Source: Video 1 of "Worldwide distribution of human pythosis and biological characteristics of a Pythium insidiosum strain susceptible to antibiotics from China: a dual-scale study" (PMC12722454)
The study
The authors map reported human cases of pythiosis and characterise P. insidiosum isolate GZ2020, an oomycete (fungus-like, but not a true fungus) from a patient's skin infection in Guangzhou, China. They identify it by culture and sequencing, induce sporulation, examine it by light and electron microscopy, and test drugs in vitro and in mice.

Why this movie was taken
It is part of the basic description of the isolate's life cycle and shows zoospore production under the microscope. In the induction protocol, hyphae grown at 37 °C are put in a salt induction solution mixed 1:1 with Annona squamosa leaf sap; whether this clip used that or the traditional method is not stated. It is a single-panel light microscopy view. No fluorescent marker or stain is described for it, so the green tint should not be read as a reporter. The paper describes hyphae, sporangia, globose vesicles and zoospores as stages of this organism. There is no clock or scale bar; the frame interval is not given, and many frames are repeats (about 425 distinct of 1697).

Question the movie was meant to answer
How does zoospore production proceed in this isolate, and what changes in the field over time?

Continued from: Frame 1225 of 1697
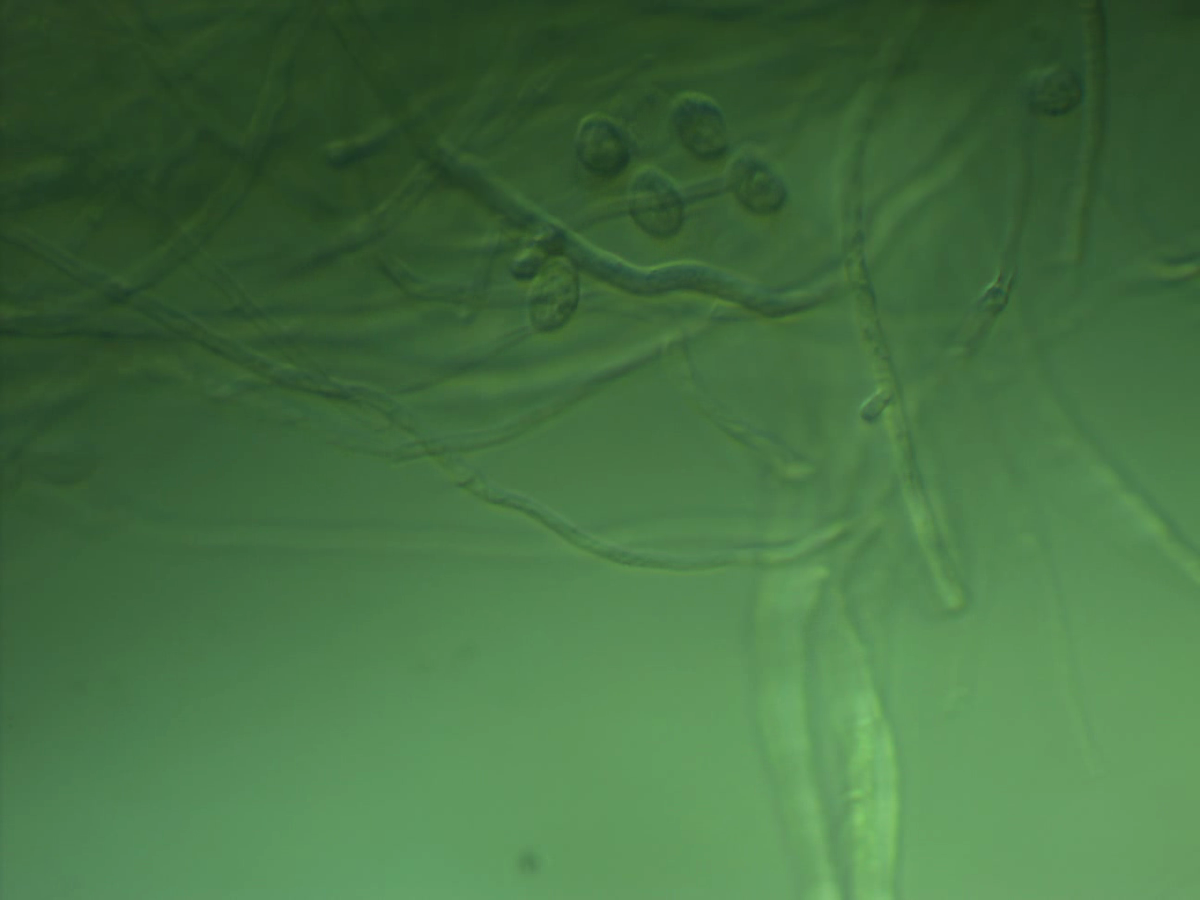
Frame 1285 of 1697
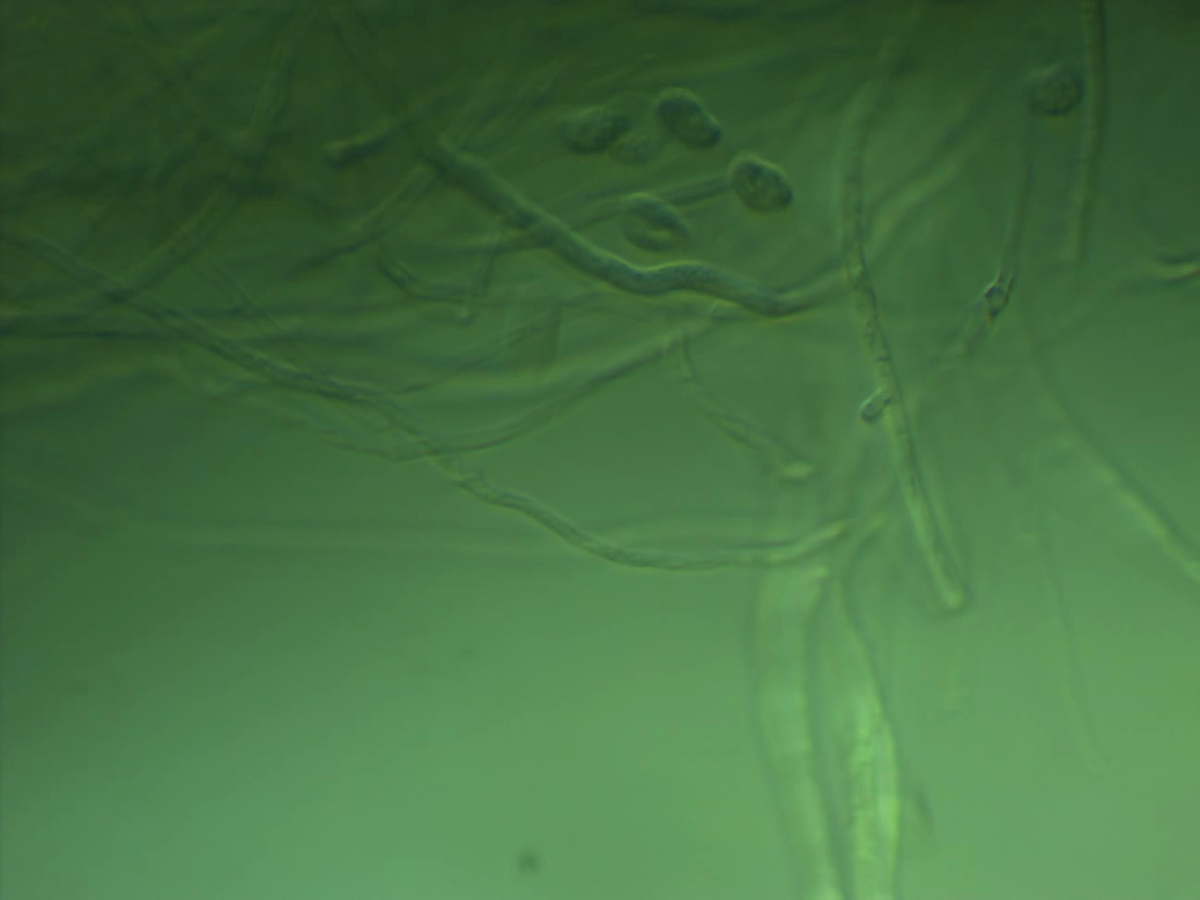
The last zoospores are leaving one by one rather than scattering, and one exit can now be followed for a short way. Of the two spores beside the central hypha, one apparently goes back across it, raising the distinct cells above from four to five. The other turns and edges outward, showing a pale lengthwise band, possibly its groove, then is gone. Later a spore in the upper group narrows to a spindle pointing at the hypha; in the next images a blur lies on the hypha, then a blurred body lies beyond it, and the upper group is one cell smaller. A passing swimmer is not excluded, but the order and direction fit a departure.

Four distinct spores then remain above the hypha, along with the faint round outline, which hardly moves. They behave unequally: the spore at the end of the thin tube and its upper neighbour mainly turn in place, the latter becoming longer and slightly notched, while the others swap positions. Weaker flagellar beating, attachment or leftover envelope could hold the quiet pair. The tube seems to stop at that spore, which modestly supports a discharge tube, though overlap could mislead.

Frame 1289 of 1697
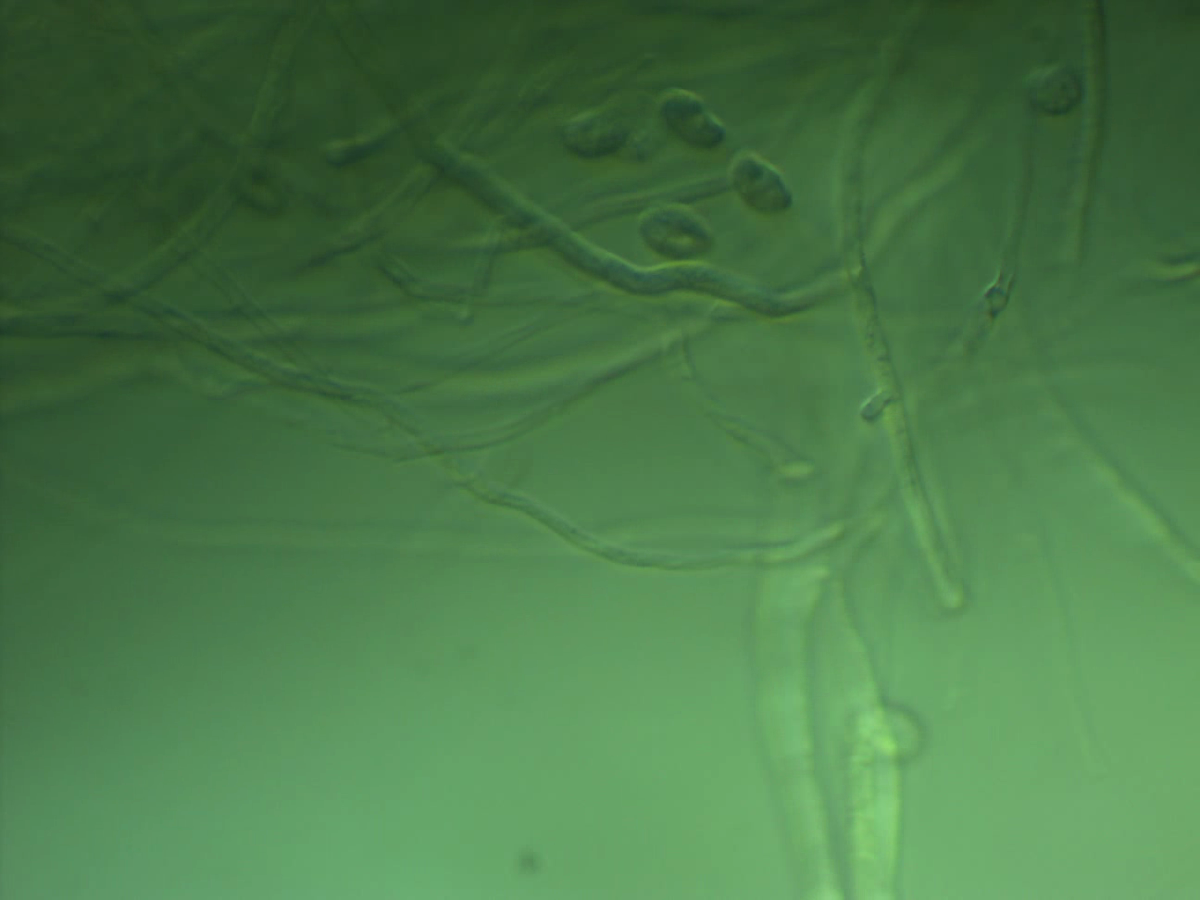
A free-swimming cell, almost certainly a zoospore, reaches the broad granular hypha below: a blurred streak beside that hypha is replaced by a rounded, defocused body overlapping its edge a little higher up. It appears too abruptly to be a bud or a new vesicle growing from the hypha. In other work, Pythium zoospores are drawn to surfaces and attach before encysting, but this cell may only be passing at another depth, and attachment would need it to stay put. Another faint rounded body appears among the hyphae away from the brood, probably a second swimmer. A blurred streak also lies farther out on the side to which a spore had just crossed, possibly that spore swimming away.

None of the four remaining spores is leaving in this step. The one nearest the central hypha shifts slightly and turns to a clear oval, while the one at the tube's end and its upper neighbour keep their places and look more notched, as cells turning their groove into view would. The faint round outline between the upper spores dims to a trace without moving off; neighbours may be covering it.

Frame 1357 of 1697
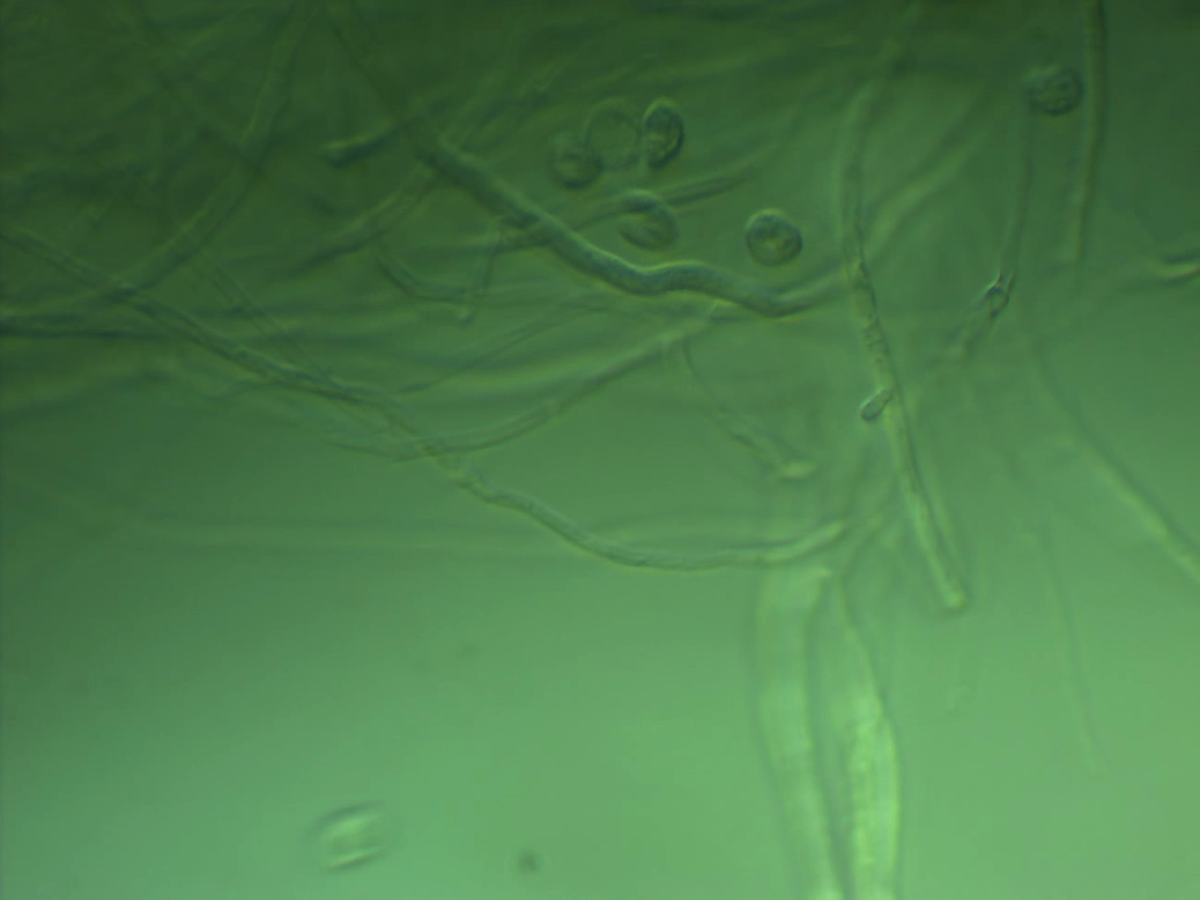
The remaining zoospores keep shuttling within the brood's old territory, and no net departure is evident. Four distinct cells persist, but they turn and change places around the fixed hyphae. The one nearest the central hypha seems to move out along it and back, although two similar cells could have swapped. Such back-and-forth movement suggests active cells still loosely confined, probably by residual envelope.

The spore at the thin tube's end first turns from notched to round in place, then slides off toward the central hypha. It was therefore not firmly attached. The exposed tube fades beyond where the spore sat, so its apparent stop there may have been overlap, weakening the case for a discharge tube.

The pale round outline persists among the upper spores. It is about as wide as a rounded spore, thin-edged, with a few granules gathered at one side, and it does not turn or swim as its neighbours do. It could be a defocused, quiet cell, or an emptied or burst one. The body beside the granular hypha is soon gone, so it was passing, not attaching. Blurred swimmers, probably zoospores, still cross the medium.

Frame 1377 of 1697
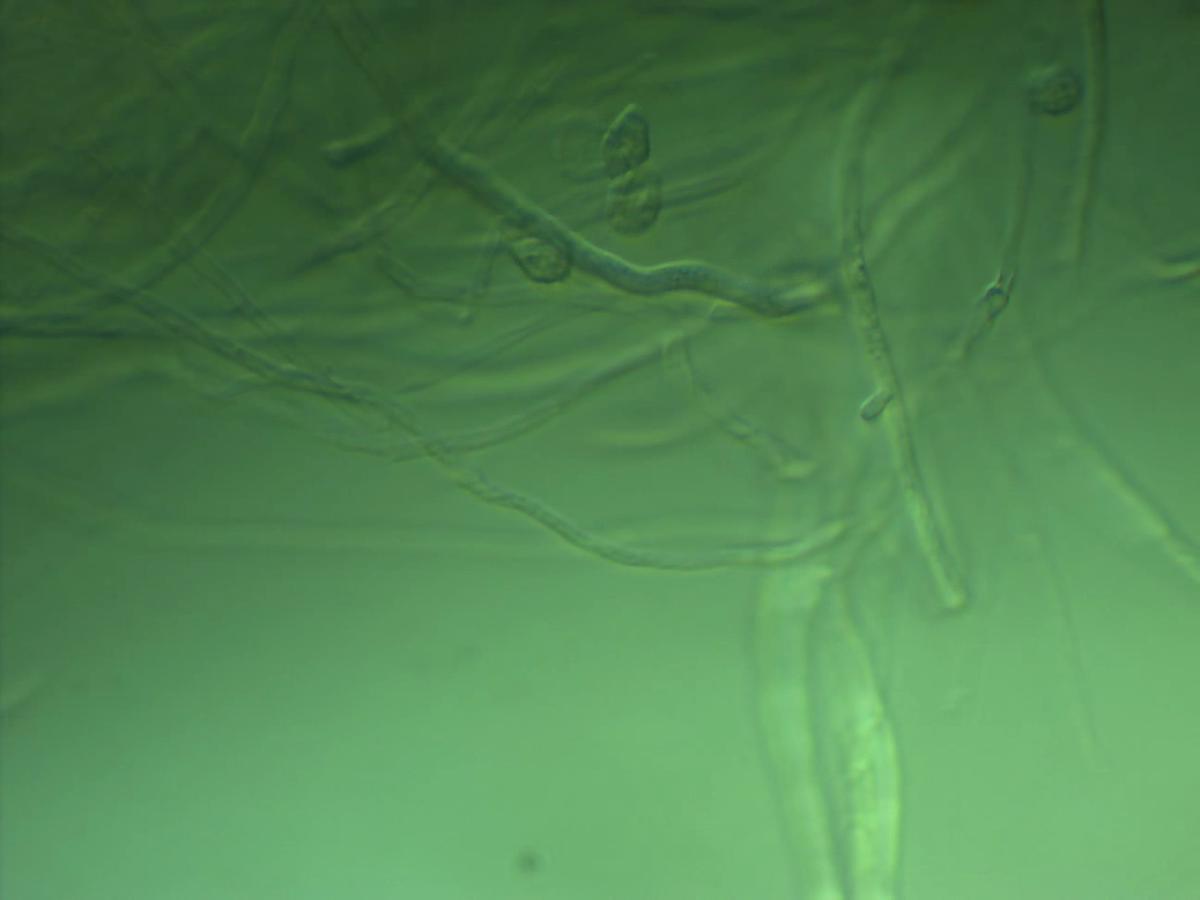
The remaining zoospores are dispersing around the central hypha, still as individuals. One from the upper group blurs, glides down to the hypha, then sharpens on its far side, first round and then oval. It probably passed over or under the hypha, showing again that the hypha is no barrier. Since the brood once occupied both sides, this is not yet a clear escape.

The outermost spore slides onto the hypha's far end and becomes a bright, defocused, flattened body that lingers there, creeping slightly along it. It has probably changed depth and may be pressed against the surface, but it has not rounded up as an encysting cell would.

The other two distinct spores draw into contact, one turning angular and pointed, as soft, wall-less cells do when they turn or press together. The pale outline beside them fades and shifts by about half its own width, so it is not a wall fixed in place. It moves just as a neighbour leaves and another presses in, so it may be a loose, passive body being pushed as easily as a defocused cell. Blurred swimmers, probably zoospores, still cross the medium, while the lone round cell stays put.

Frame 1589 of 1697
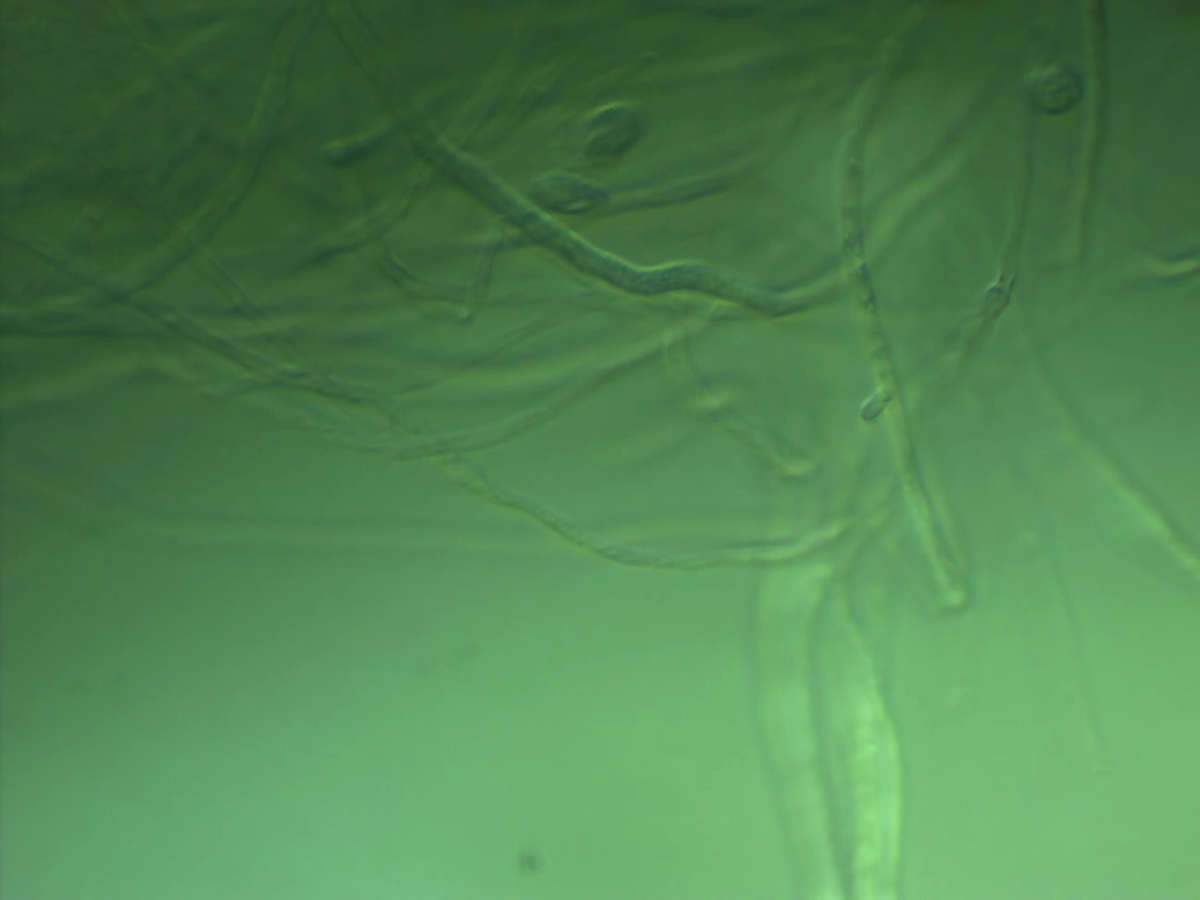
The brood is down to its last two zoospores. The one that had crossed to the far side of the central hypha moves farther from it, taking on a blunt, pointed outline, and is then gone. The flattened body at the hypha's far end also leaves, so it was not settling there to encyst.

The remaining pair first overlaps, then separates into two rounded cells, each with a central fold, probably the groove. One and then the other narrows to a spindle. Such reversible changes fit flattened, grooved cells rolling from face to edge, probably driven by flagella. They stay within the old brood area, but with so few left, crowding cannot be what holds them; leftover envelope or weak propulsion might.

A round, coarsely granular cell, probably a zoospore, arrives as a blur at the neighbouring granular hypha, then sits sharply in focus and almost motionless for about forty frames before streaking away. It looked like a settled cyst but could still swim, so stillness on a hypha alone does not show encystment. Other swimmers blur through the medium, one along a curved path, as actively steering cells would. The hyphae and presumed cyst are unchanged.

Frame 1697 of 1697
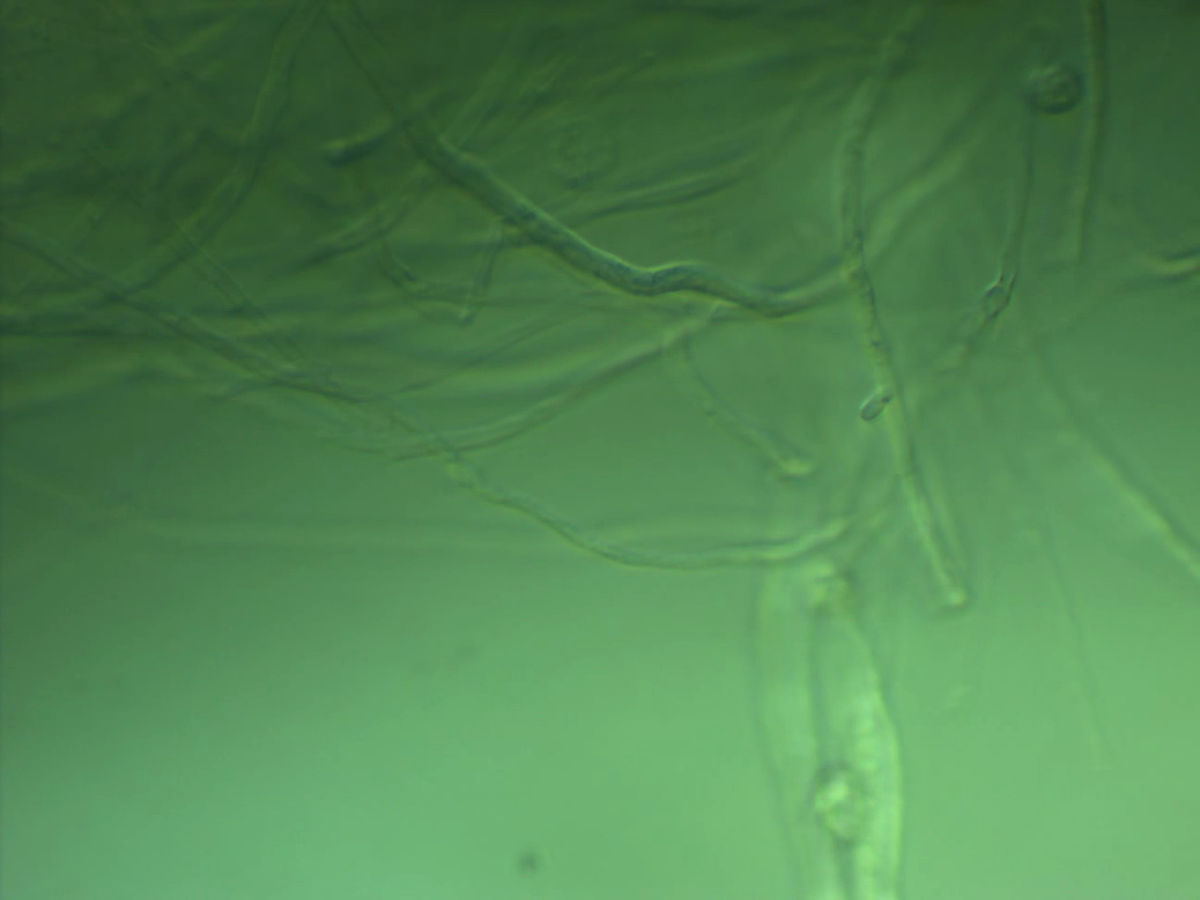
The vesicle has finished releasing its zoospores as far as this focal plane shows, and the last two go by the same route. The pair overlaps once more, then one blurs across the central hypha and sharpens on its far side as a folded oval, probably showing its groove. The other follows: it drops toward the hypha and is seen blurred on top of it just as the first streaks away, and then both are gone. Swimmers, probably zoospores, still blur past. The hyphae hold their form throughout, so the brood was lost by cells leaving over time, not by one burst or general lysis.

A pale, lobed round outline stays in the old brood area and does not move once the last spores have left. Its earlier shifts came only while spores jostled beside it, so it is probably a passive body: an emptied or failed spore, a quiet cell at another depth, or residual material.

A rounded, granular cell arrives between the broad hyphae below and remains there to the end, changing outline slightly. It stays about twice as long as the earlier cell that sat still on a hypha and then left, so it may have settled, but the comparison urges caution. No cyst wall or germ tube is visible, and contact at the same depth is unproven. Zoospores of this species swim for roughly half an hour before encysting (PMC11390559).

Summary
*Pythium insidiosum* makes its dispersal stage by delivering hyphal cytoplasm into a thin vesicle and cleaving it into biflagellate zoospores, up to about 40 per sporangium in other work (PMC7160450); delivery and cleavage precede this movie. With no clock, times are frame numbers. At frame 1 several dozen rounded cells are already packed around a hypha, and from the first images they trade places while the hyphae stay still, so flagella, though unresolved, probably drive them. The brood widens modestly by frame 445, then keeps a fairly constant outer limit, suggesting an envelope too thin to see. Zoospores turn and change outline as soft, wall-less cells would. Probable losses begin around frames 745–801 at one side, and a lone spore there is gone by 844. Between 1013 and 1225 the brood falls from fifteen or more to about six. The last two cross the central hypha and leave by about 1615, without a general burst. One granular cell then sits between broad hyphae below until the end.

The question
The movie answers partly. It shows the end of zoospore production well: separate cells confined together (frame 1), active rearrangement (1–685), gradual thinning (745–1225), a few stragglers (1285–1589), and a nearly empty brood area among unchanged hyphae (1697). A pale, passive round outline remains there. The movie does not show sporangium formation, cytoplasmic discharge, cleavage, flagella or envelope rupture, and the discharge tube was never identified with confidence. Most exits were inferred from disappearances, so some cells may have changed depth; a few late ones (about 1279–1285 and 1594–1615) can be followed across the central hypha before they blur away. Encystment is only hinted at in the final frames. Elapsed time and swimming speed cannot be given.

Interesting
Zoospores leave gradually, starting at one side, and the last few linger after crowding ends. In other work, P. insidiosum zoospores are freed when the sporangium membrane ruptures (PMC11390559). A local opening, residual envelope or unequal motility could explain the slow emptying here. I am fairly confident of the gradual loss, not of its cause. Label membrane and wall, and image flagella at high speed through depth.

Free swimmers, probably zoospores, cross the medium from about frame 25, some 700 frames before any loss from this brood is seen. Neighbouring sporangia have probably discharged earlier, making release asynchronous. Confidence is fairly high, though an unseen escape before the movie is possible. Wide-field timed imaging of many vesicles after induction would test it.

Some free cells stop on hyphae. One stays only about 10 frames (967–973); another sits round and still for about 40 (1498–1534) and then swims off; the last stays about 75 until the movie ends. So stillness is not yet encystment, and pausing on a hypha can be reversible. Confidence that the last cell has attached is low. Follow such cells longer with a cyst-wall stain such as calcofluor white, and compare settling on living hyphae, killed hyphae and inert fibres.

